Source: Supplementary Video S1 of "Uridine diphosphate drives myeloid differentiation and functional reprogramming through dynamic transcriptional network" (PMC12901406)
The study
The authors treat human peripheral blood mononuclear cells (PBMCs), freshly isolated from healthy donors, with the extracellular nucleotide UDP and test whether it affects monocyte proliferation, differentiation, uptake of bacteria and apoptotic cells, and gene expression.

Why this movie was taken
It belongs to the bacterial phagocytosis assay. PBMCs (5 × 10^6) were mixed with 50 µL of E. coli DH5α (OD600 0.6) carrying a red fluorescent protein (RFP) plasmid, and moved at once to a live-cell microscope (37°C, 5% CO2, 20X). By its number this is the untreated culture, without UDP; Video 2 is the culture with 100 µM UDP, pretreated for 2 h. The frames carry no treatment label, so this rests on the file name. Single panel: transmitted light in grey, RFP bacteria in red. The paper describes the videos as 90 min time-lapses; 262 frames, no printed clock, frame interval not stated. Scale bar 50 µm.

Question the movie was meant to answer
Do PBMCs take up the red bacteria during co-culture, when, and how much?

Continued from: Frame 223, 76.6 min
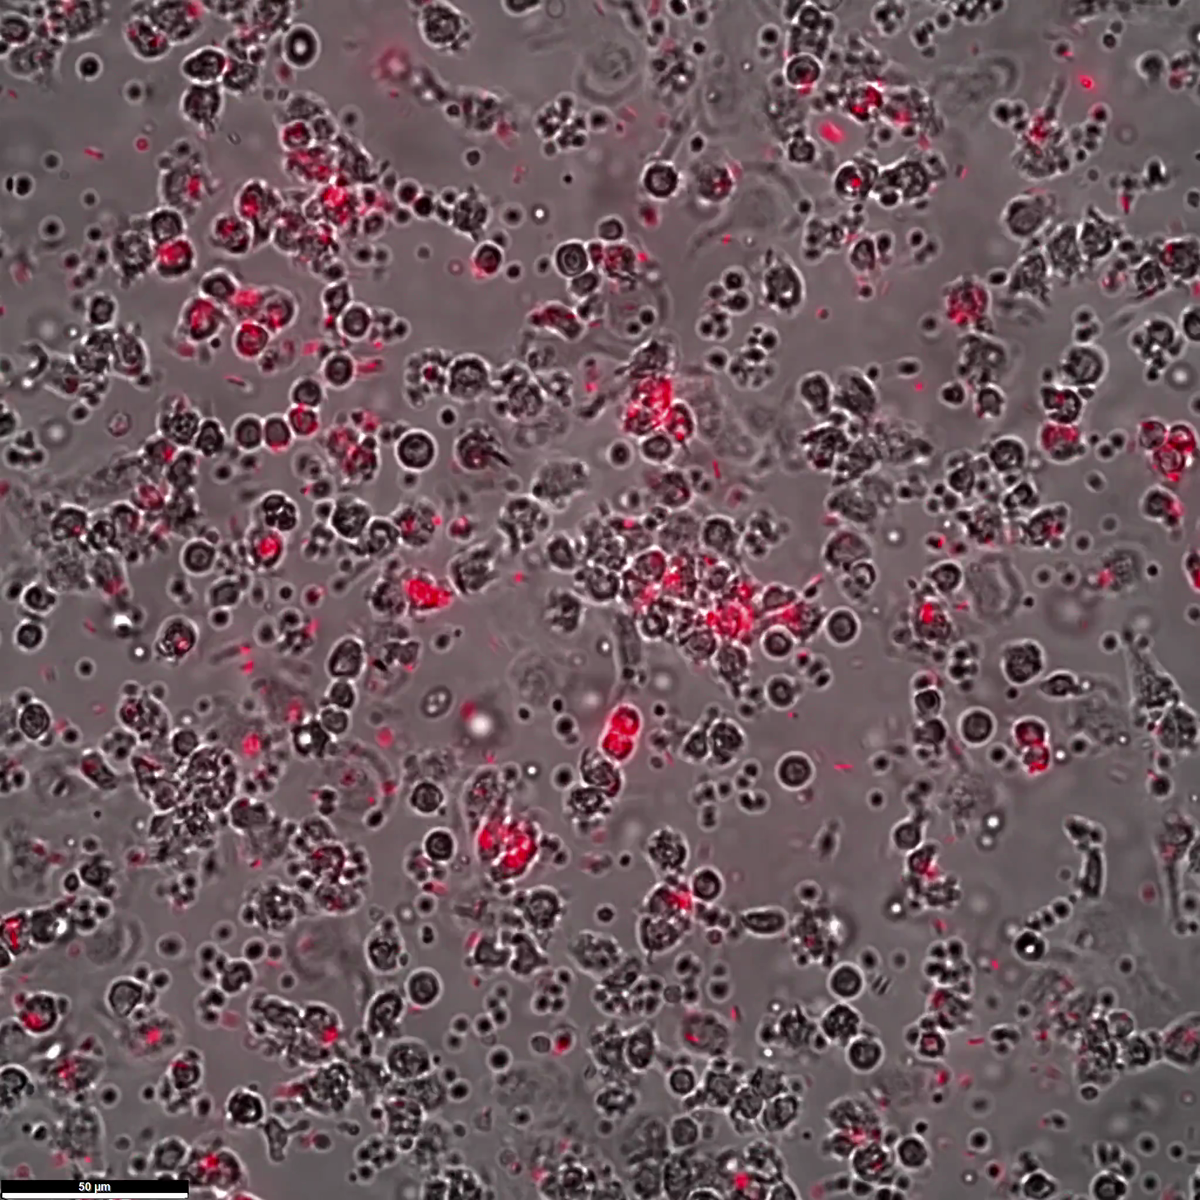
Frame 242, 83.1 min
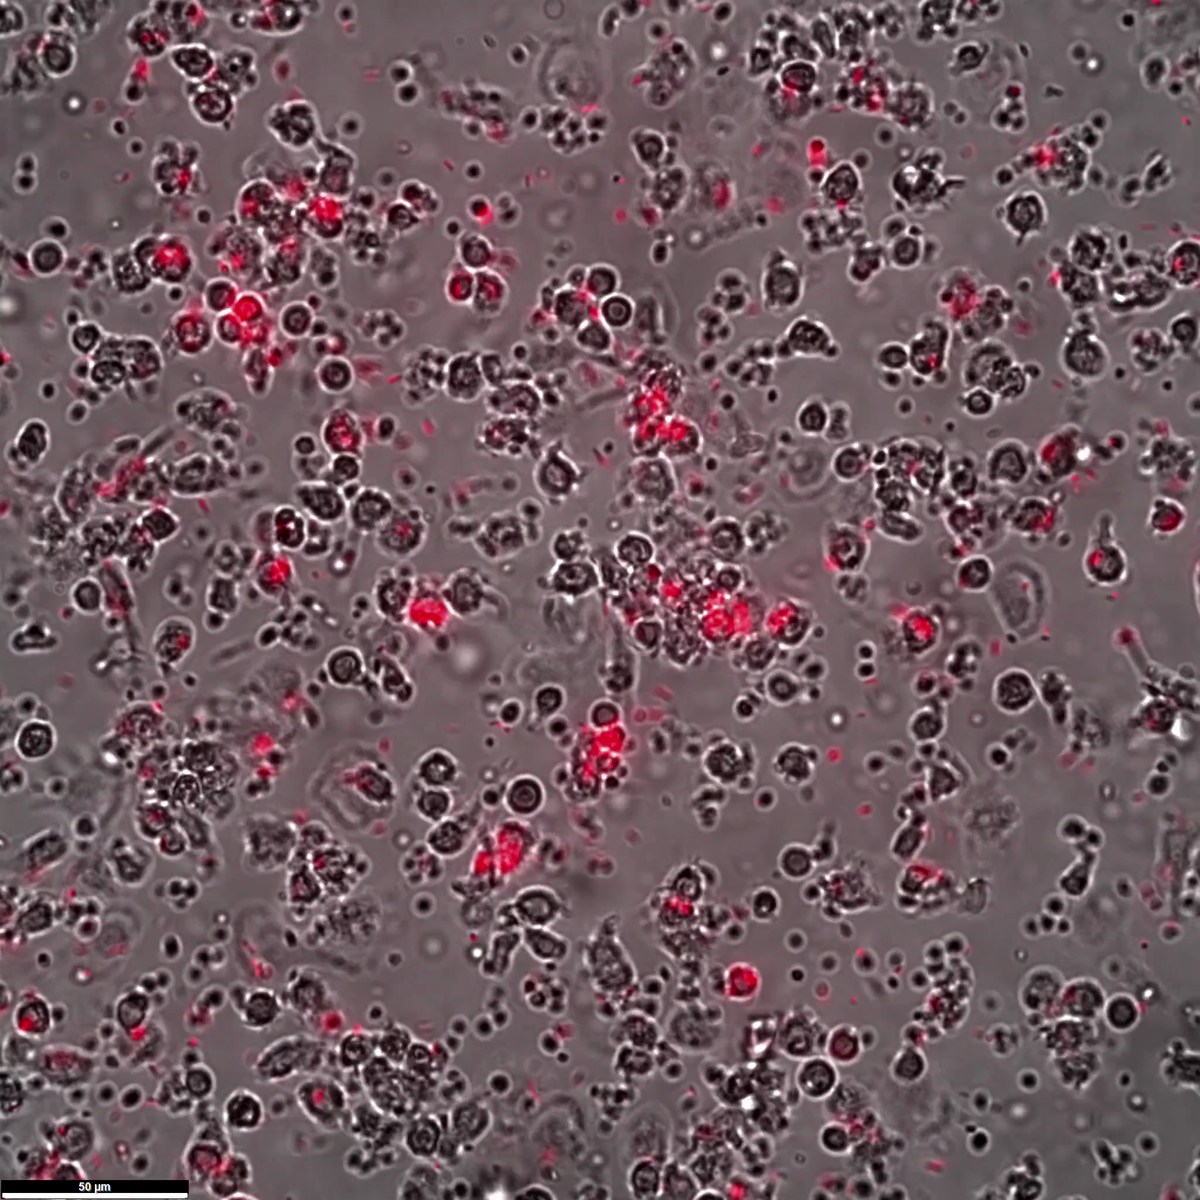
Bacteria are staying on a small set of adherent cells while passing cells come and go. The compact RFP body left of the central aggregate, the smaller RFP-bright cell further left and the ruffled cell below keep their loads as pale neighbours rearrange, so firm binding or uptake is likely there. By contrast, the RFP clump at the right edge is gone by 77.6 min, the RFP-bearing pair nearby by 78.6 min, and a bright group at the left edge at 80.0 min has left by 81.0 min.

The best uptake candidate is the granular cell right of the aggregate. Its clump stands out at the rim at about 78.6–79.3 min, is largely within the outline by 80.7 min, and lies well inside at 83.1 min. A clump that could still project so late had probably been held at the surface, and may be enclosed only now; rotation of the cell remains possible.

Below the central aggregate, the two evenly lit bodies become a short chain by 80.0 min, then an irregular, patchy RFP mass over granular cells by 83.1 min. Rolling coated cells explain this better than filled phagosomes. At upper left, the RFP-bearing cells tighten into a rosette around one bright cell.

A thin, spread cell lower left of the compact body keeps a small RFP spot as it contracts to a granular form by about 82 min, making it a modest candidate. No engulfment can be followed to closure.

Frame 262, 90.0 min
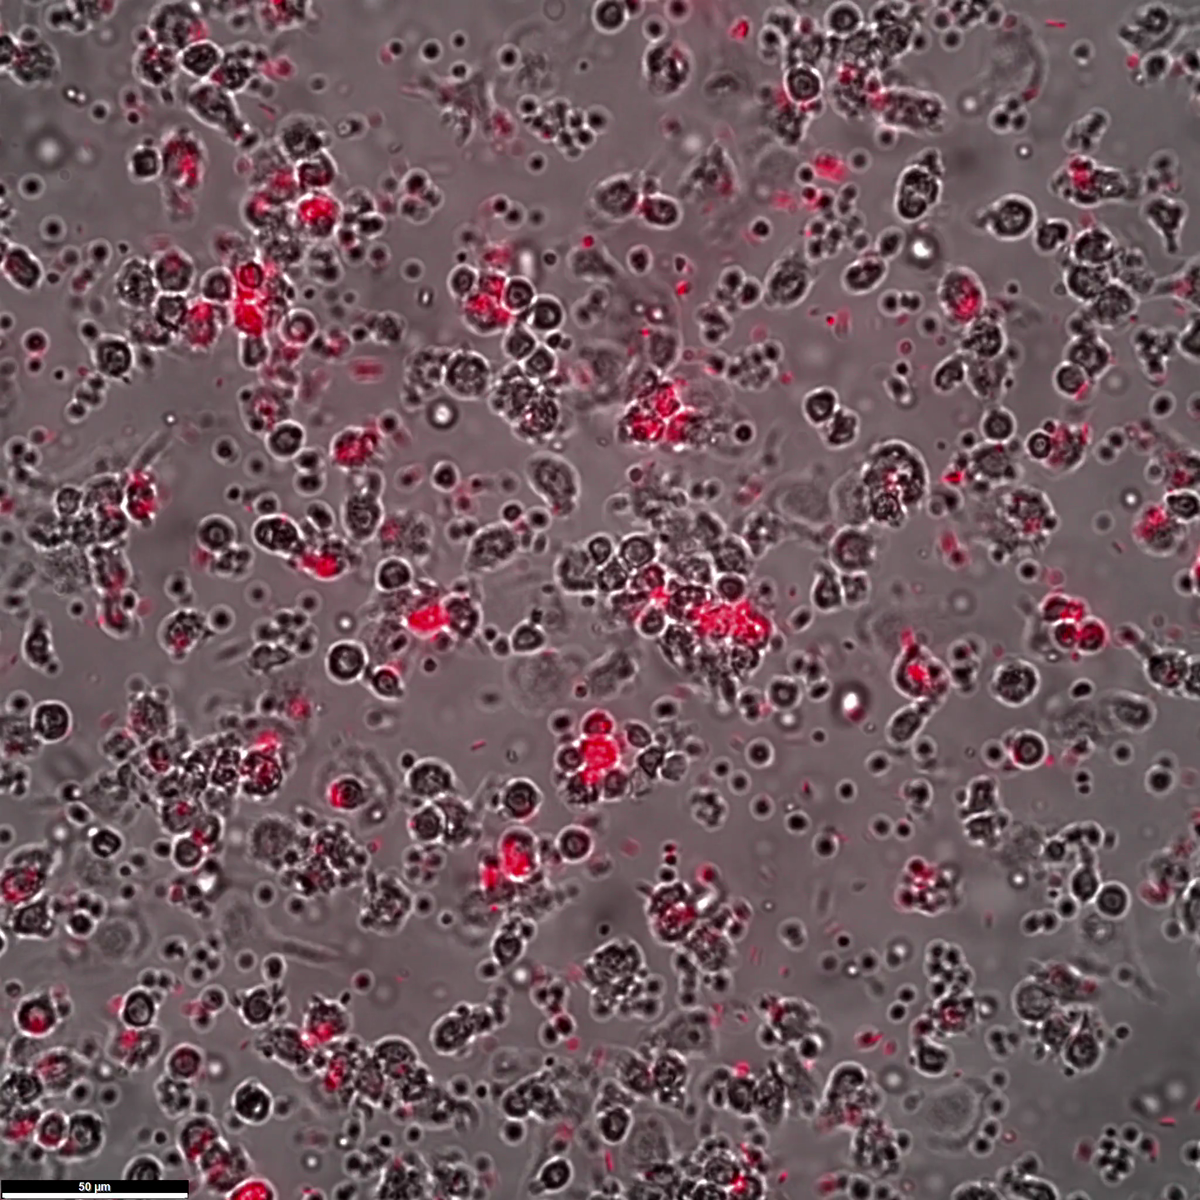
A few cells now carry their bacteria steadily, while coated cells still merge into larger clusters. Right of the central aggregate, the granular cell that caught a clump at about 64 min still has it at 90 min, now deep within its outline from 83 min on, with a second RFP spot at its edge. A clump followed from free, to touched, to inside the outline is the movie's strongest case for uptake, though one focal plane cannot show that it is enclosed.

The small RFP-bright cell left of the compact body is the clearest moving carrier: it shifts about 12 µm in one direction over 7 min and keeps its load, while its dark neighbour moves little. At roughly 1.7 µm/min this is slow enough for crawling and unlike the abrupt jumps of drifting rafts, so it may be a phagocyte carrying firmly bound or internalised bacteria. The compact body, the aggregate and the ruffled cell below and left also keep their RFP.

Above and left of the aggregate, two RFP-bearing groups close their gap and touch by about 87.6–89.0 min, probably through bacterial or platelet bridges. The mass below gathers pale round cells at its rim, while an RFP-bright neighbour seen at 84.1 min is gone by 85.5 min.

By 90 min, this culture shows lasting bacterial association in a subset of cells. Uptake is likely in a few, but RFP overlap cannot measure it.

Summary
PBMCs bind live E. coli, and the bound bacteria also appear to link cells together. At 0 min, free RFP rods, rim contacts and drifting clumps are already present. RFP-covered area is about 0.1% of the field, rises to 0.2% by 21 min, 0.8% by 41 min and 1.4% by 65 min, falls to 1.0% when a large raft leaves, and ends near 1.2%. Settling, adhesion, arriving cells and possibly bacterial growth all contribute.

Most bonds prove weak. From about 41 to 70 min, coated cells near the right edge form strings, then a raft that folds, breaks and compacts on a slender tether, and leaves between 70.0 and 70.3 min. The lower-left hub also sheds cells. Fluid drift explains these jumps better than crawling.

A smaller population holds on. The central aggregate and the group above it stay loaded to 90 min. Below and left of them, a compact RFP body present by 38 min resolves into a ruffled, granular cell, probably a monocyte, whose site stays loaded to 90 min. An RFP-laden cell that lodges left of the aggregate at 57.9 min also stays. Granular cells take bacteria too: one from a round neighbour at 43–45 min, another as a free clump at about 64 min.

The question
The movie answers this partly. Cells acquire and keep bacteria from the first minutes, most strongly between about 25 and 65 min. The best uptake case is the granular cell right of the central aggregate: an RFP clump about 4 µm across lies free until about 61 min, touches the cell at about 64 min, moves between its rim and its outline until about 80 min, and lies well inside it from 83 to 90 min. Next best are the ruffled, RFP-filled cell below and left, and the small cell that moves about 12 µm with its load from 83 to 90 min.

It does not prove that bacteria were internalised, since one focal plane cannot separate inside from on top. Nor can it say how much, because surface coating, overlap, drift and growth all change the RFP signal. Video 2, the culture labelled as UDP-treated, follows a similar RFP-area course to about 70 min (1.5%) and ends higher (2.8%), but its cells start in larger clumps and less well focused. Two single fields cannot show an effect of UDP.

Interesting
1. Bacteria pass between cells. A small, round, lymphocyte-like cell slowly gains RFP from about 27 to 37 min, then loses about half of it as a granular cell presses against it and gains a patch (43.4–46.2 min). Lymphocytes may thus hold bacteria at their surface and hand them to monocytes, as red blood cells were reported to do for pig macrophages (PMC6410693). The shift of RFP is clear; cell identities and uptake are not. CD14, CD3 and CD19 staining, with antibody to outside bacteria, would test this, and counting all RFP-positive cells would overstate phagocytosis.

2. RFP-rich cells form flexible, breakable rafts, most dramatically before the loss at 70.3 min. Bacterial adhesins or platelets could bridge them. Many platelet-sized clusters look largely unlabelled at 70.0 and 90.0 min, which slightly favours direct bacterial bridging. Rafts are clear; the glue is a guess. Platelet depletion, fimbriae-deficient E. coli and mannose would separate these causes.

3. The RFP load stops rising after about 65 min although free rods remain at 90 min. Binding sites may fill, cells may leave as fast as they arrive, or growth and clearance may balance. I am unsure, because a diffuse signal between cells also climbs throughout and drift changes the sample. Bacteria-only controls, colony counts and non-growing bacteria, with cytochalasin D to block engulfment, would help.

